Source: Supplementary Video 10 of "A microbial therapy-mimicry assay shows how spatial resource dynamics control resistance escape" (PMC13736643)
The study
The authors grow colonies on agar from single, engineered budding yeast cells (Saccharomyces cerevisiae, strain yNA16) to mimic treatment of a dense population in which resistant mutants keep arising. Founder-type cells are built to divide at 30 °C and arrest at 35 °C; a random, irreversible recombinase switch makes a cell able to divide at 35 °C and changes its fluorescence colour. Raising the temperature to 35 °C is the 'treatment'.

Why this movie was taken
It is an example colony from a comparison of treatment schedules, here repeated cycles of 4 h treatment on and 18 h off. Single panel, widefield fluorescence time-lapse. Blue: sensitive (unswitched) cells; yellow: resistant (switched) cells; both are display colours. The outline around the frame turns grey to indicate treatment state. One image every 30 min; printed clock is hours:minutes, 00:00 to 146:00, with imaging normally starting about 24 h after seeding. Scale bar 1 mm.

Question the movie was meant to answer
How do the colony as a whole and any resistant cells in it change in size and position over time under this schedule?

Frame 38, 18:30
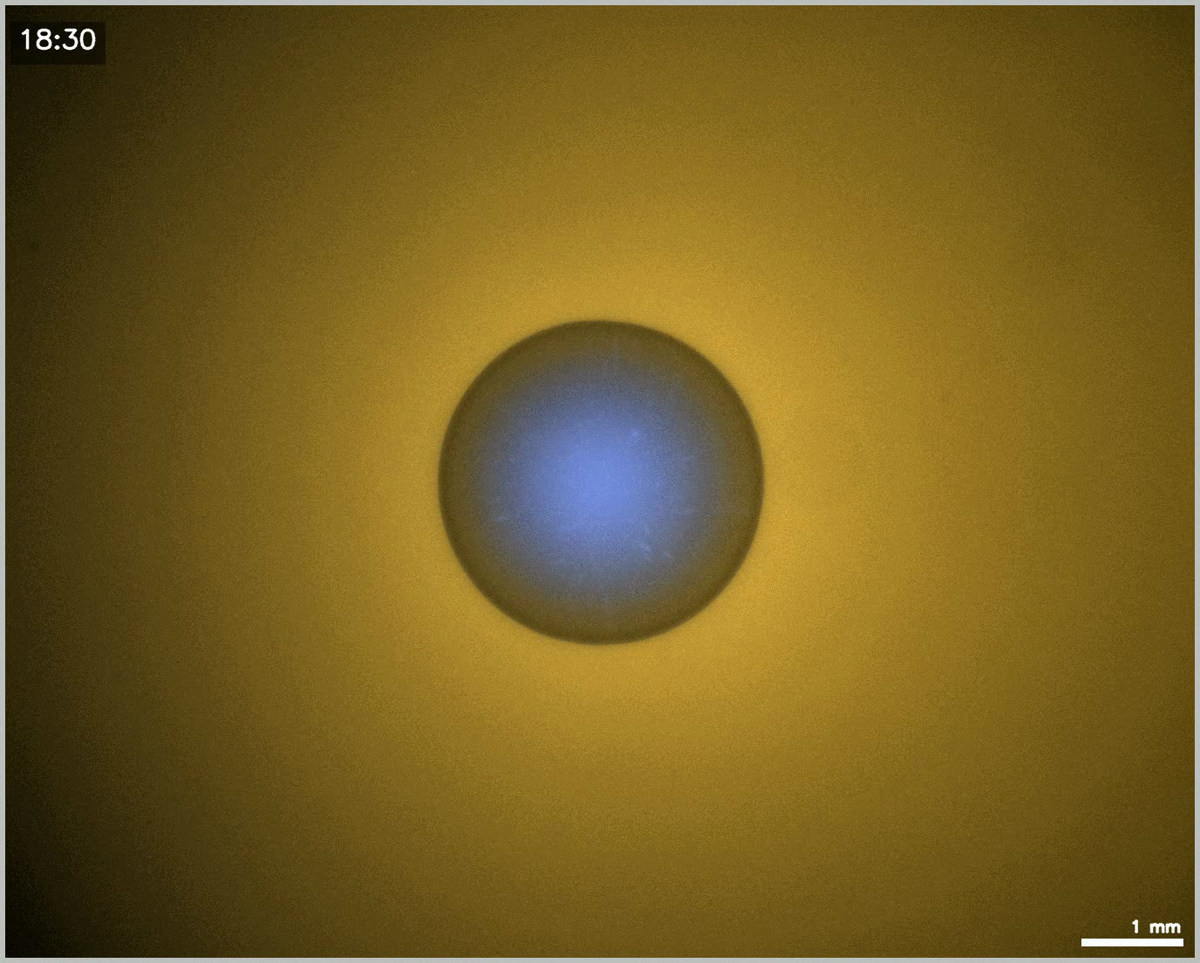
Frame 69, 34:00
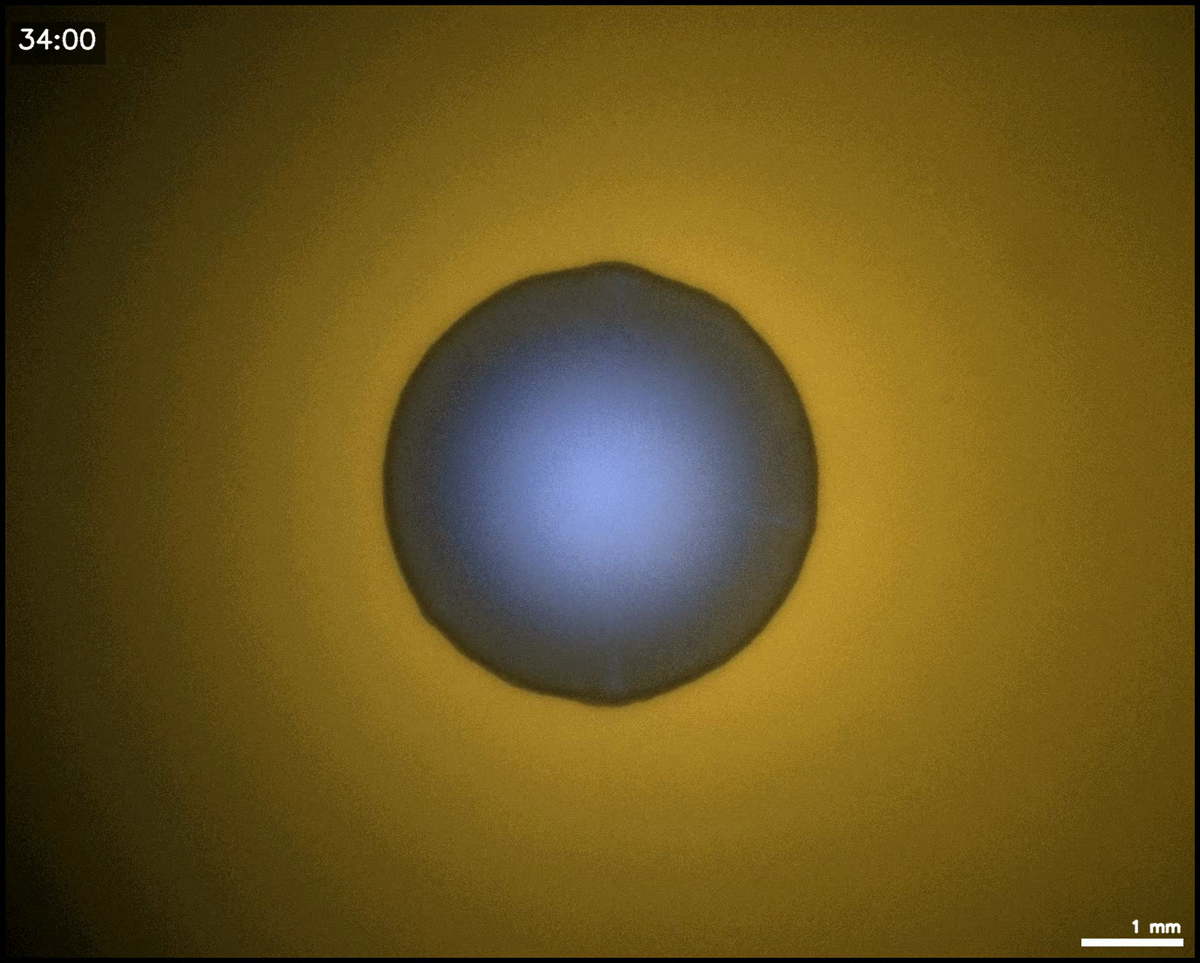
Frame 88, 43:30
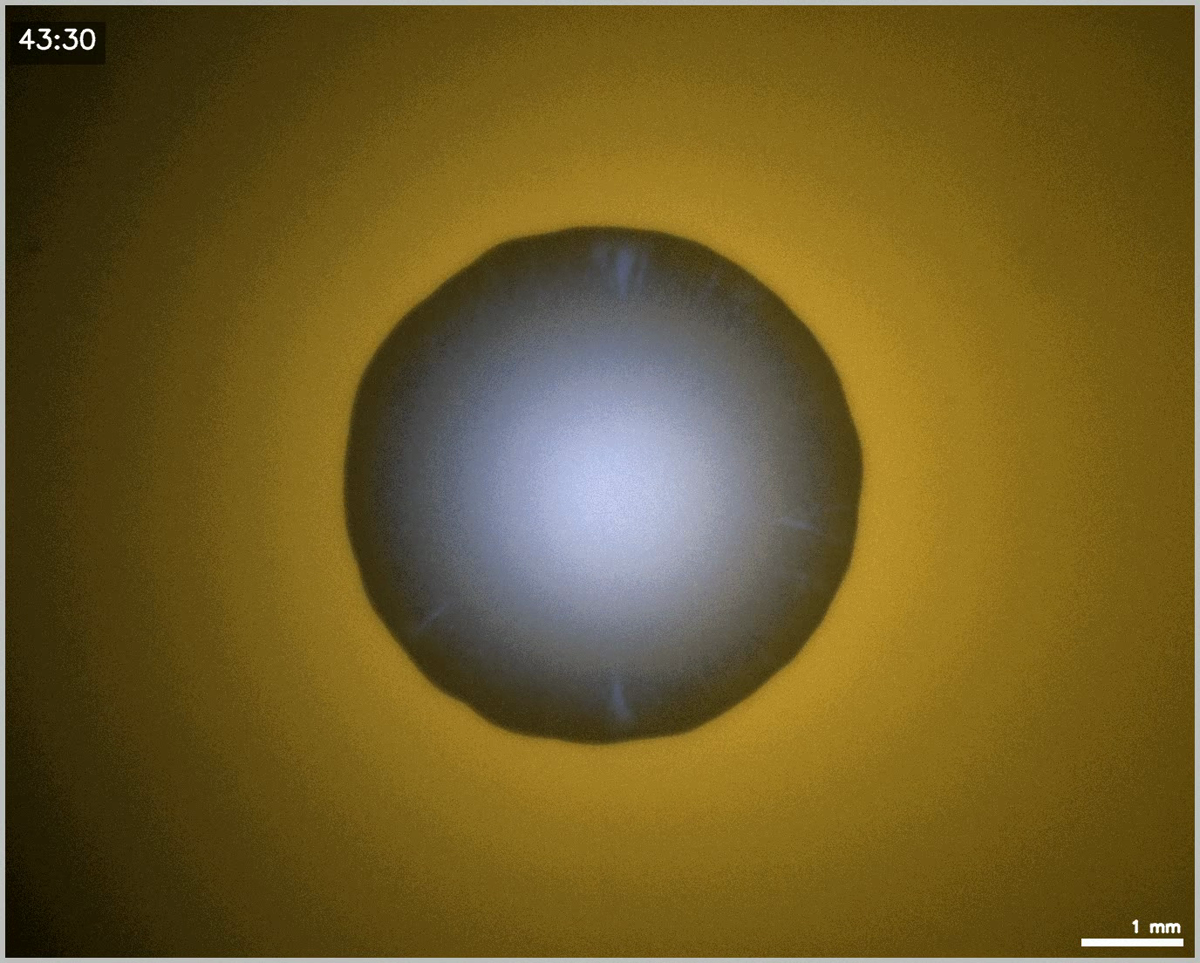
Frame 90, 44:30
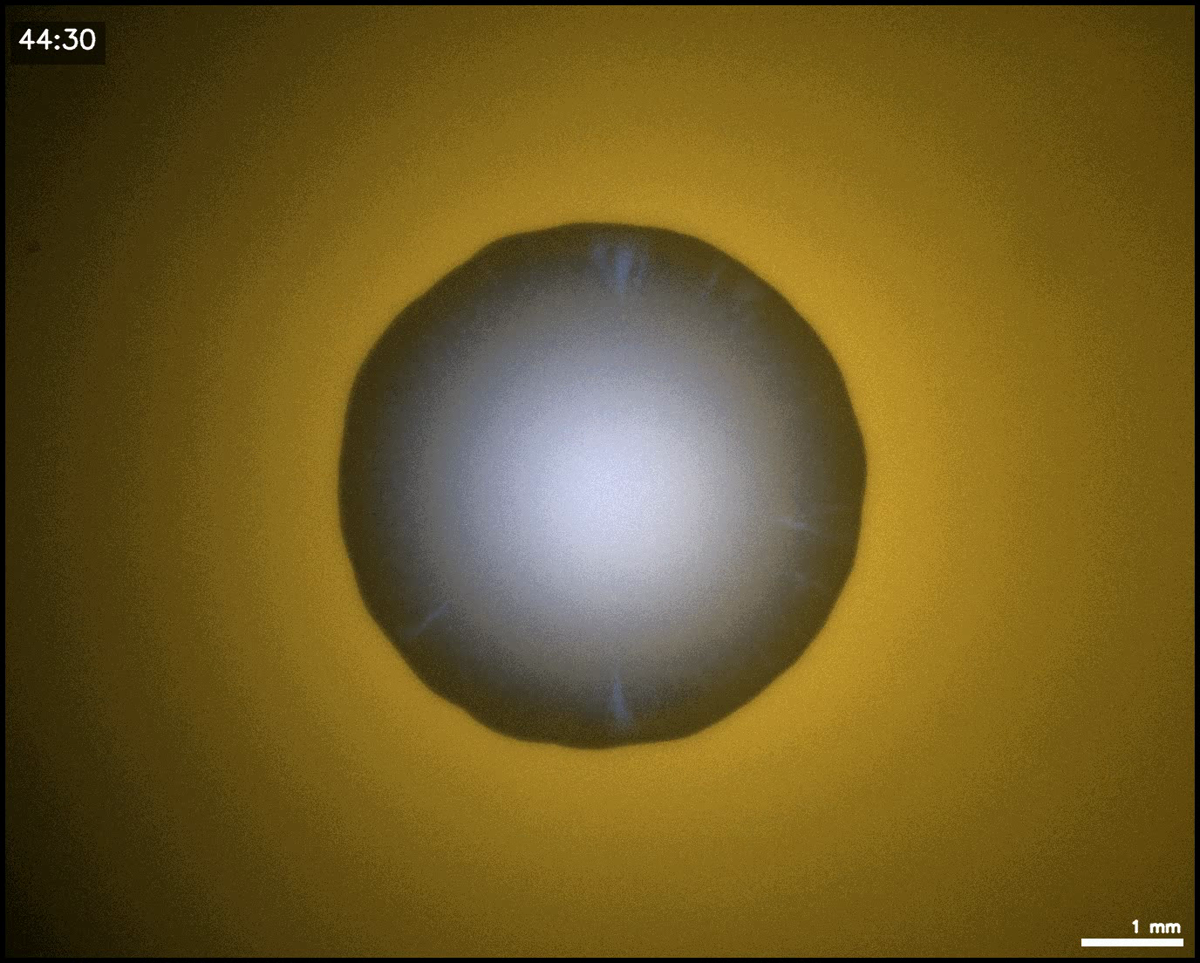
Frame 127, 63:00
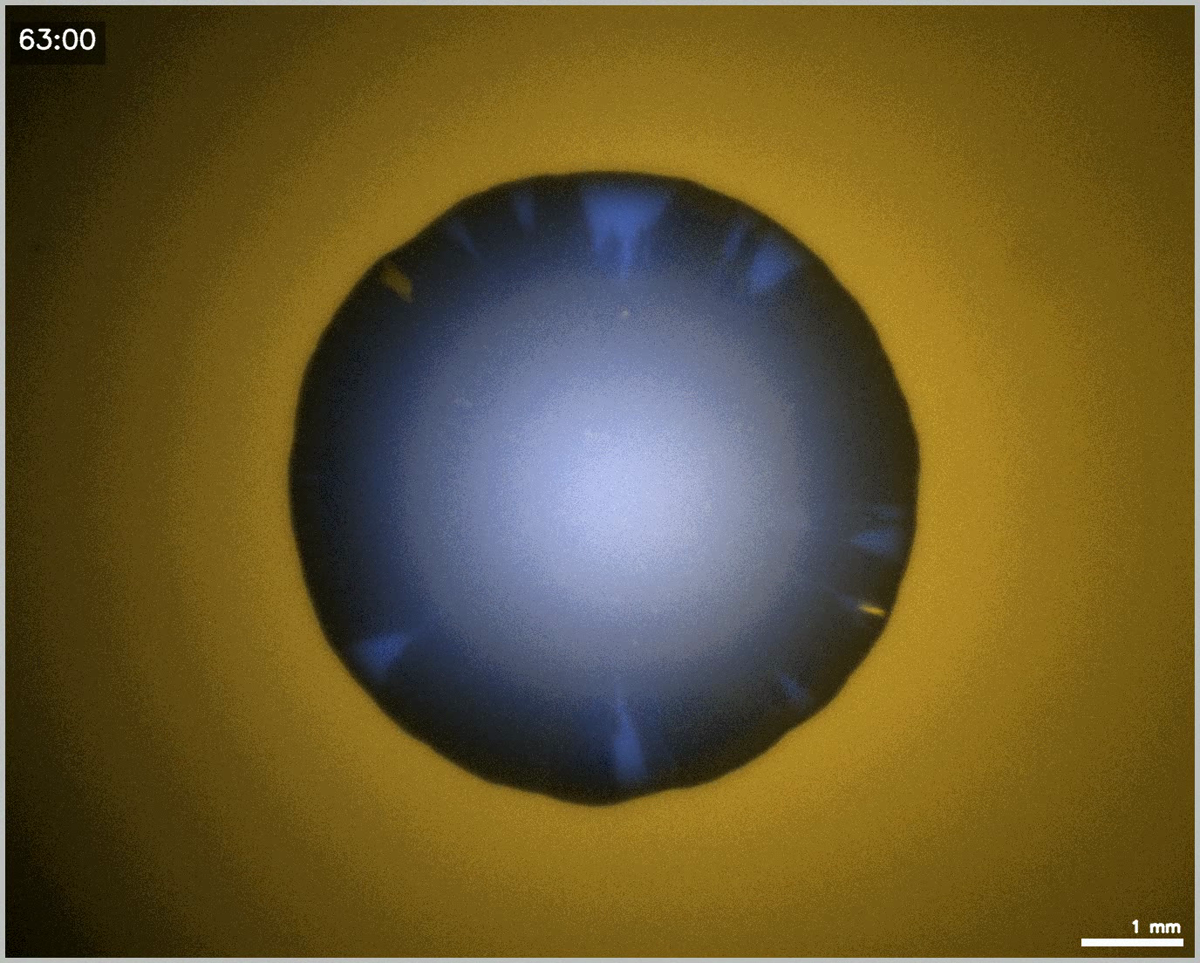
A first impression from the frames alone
The cost of treatment falls almost entirely outside the treatment window. Seen: the sensitive rim keeps or slightly raises its pace through each 4 h at 35 °C. It slows within about 2-3 h of the return to 30 °C and stays slow for roughly ten hours or more in each of the first five cycles; after the sixth it is still slow at the end. Inference: division function made at 30 °C is used up or diluted slowly, and rebuilding it at 30 °C is just as slow, so the rim's response runs out of phase with the applied schedule. A 4 h pulse then acts as a much longer arrest, and the on/off labels do not describe what the cells experience. Alternatives are heat stress recovery, or deeper growing layers carrying the rim forward while edge cells are already arrested.

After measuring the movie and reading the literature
Colony growth stalls after, not during, treatment
When a yeast colony gets four hours of growth-stopping heat, its edge moves as fast as or faster than before for most of that time and then slows for ten hours or more afterwards, a delay the source paper already measured and built into its model.

What could not be tested comes first: whether edge cells stop dividing within the pulse, and which molecule sets the delay. The movie shows a colony edge, not cells.

The observation holds. In one colony given six 4 h heat pulses, the sensitive rim has a speed peak inside the window in 6 of 6 pulses and its slowest stretch in the pause in 6 of 6 (72, 56, 48, 41, 40, 38 um/h falling to 18-20), in all four quadrants. Against one untreated colony, pulses 1-3 cost -16, 13 and 19 um while on and 525, 436 and 341 um afterwards. Warmth alone speeds growth, so a fairer baseline puts 2-13% of the cost inside the window, and imaging jumps inflate two of the outside figures by 20-30 um. The title needs a limit: for one 14.5 h pulse, 27-33% of the cost falls inside.

The slowing is timed from the start of heat. Four of four other treated colonies show the delayed fall, including one never cooled; the untreated colony does not cycle. First-pulse courses run close together for about seven hours, then part by pulse length. After warmth correction the 4 h colony sits slightly above the two still-heated ones from about +6 h, so ending the heat may help early.

General heat stress is unlikely. A resistant bulge in the same frames goes 39, 43, 37 and 34, 36, 32 um/h before, in and after two pulses, while the sensitive rim goes 30, 37, 21 and 28, 35, 20. That is one bulge, not a resistant colony.

So the timing half of the first reader's inference, slow on and slow off, is supported. The molecular half is not tested. The strain has a disrupted CDC26 gene, and yeast lacking Cdc26 cannot complete mitosis when hot; slow failure and rebuilding of that machinery fits, but so do deeper cells pushing the edge or arrested cells swelling.

The finding is in the source paper. Supplementary Fig. 1a plots the same bump, fall, trough and recovery; the Methods fit the delays; Supplementary Fig. 11 places the modelled 4/18 trough in the pauses; Supplementary Fig. 8e shows it for longer pulses. Fig. 5e, which covers this schedule, could not be viewed. What remains is minor: the cost split, the in-frame heat control, and a measured course that rises first and dips lower than the model's growth factor. Speed and growth rate differ, so that gap is only a lead.

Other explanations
(1) General heat stress or cooling shock as main cause, about 5%: against, the resistant bulge in the same frames barely slows (2 of 2 pulses, one bulge) and continuous heat gives the same fall. For a part: a cooling step of about 10-15% sharpens the drop at release. A resistant-only colony on this schedule was not available.
(2) Front mechanics, about 35% as a major contributor: deeper cells still pushing the edge, or arrested budded cells still enlarging; long recovery could be a few dividers outgrowing the rest. No single-cell data here, so it is not separable from molecular run-down.
(3) Nutrients or colony size, about 2% for the cycles: 1 of 1 untreated movie slows smoothly without cycles. It explains part of the shrinking peak.
(4) Late or wrong outline, about 3%: speed rises within about an hour of the grey outline, and the resistant bulge rises too.
(5) Tracking, focus or display artefact, about 2%: 4 of 4 quadrants agree; overlay on the edge. Single-frame jumps exist but are far smaller than the cycles.

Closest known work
Nearest: PMC13736643 (source, opened): same delays measured, plotted and modelled in the same strain. Left over: a cost split by window (3 cycles, 1 colony), and a resistant bulge as in-frame heat control (1 bulge, 2 pulses). PMC1847674 (opened, passages): yeast without Cdc26 is temperature sensitive for mitosis; same gene, no colony front, no pulse or recovery timing. PMC9789051 (opened, passages): synthetic mutations in dense colonies; its delay is evolutionary, not arrest kinetics. PMC8443724 (abstract only): colonies under antibiotic, no pulses mentioned.

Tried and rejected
The first fan tracker jumped to the sensitive boundary and was discarded; the path-based tracker followed the outer edge. The 6.5 h bulge as a second control agrees loosely but is noisy and leaves the frame; not counted. Release to 30 C as the trigger: rejected, since continuous heat gives the fall. A fall wholly unaffected by ending the heat, which I stated more strongly at first: narrowed after warmth correction. Cost outside the window as a general rule: rejected for the 14.5 h pulse, 27-33% inside up to 44 h after onset. The 9 h movie was measured for speed (3 pulses), not cost. Literature searches 25, 26, 31 and 32 found no other study of such delays at a colony front.

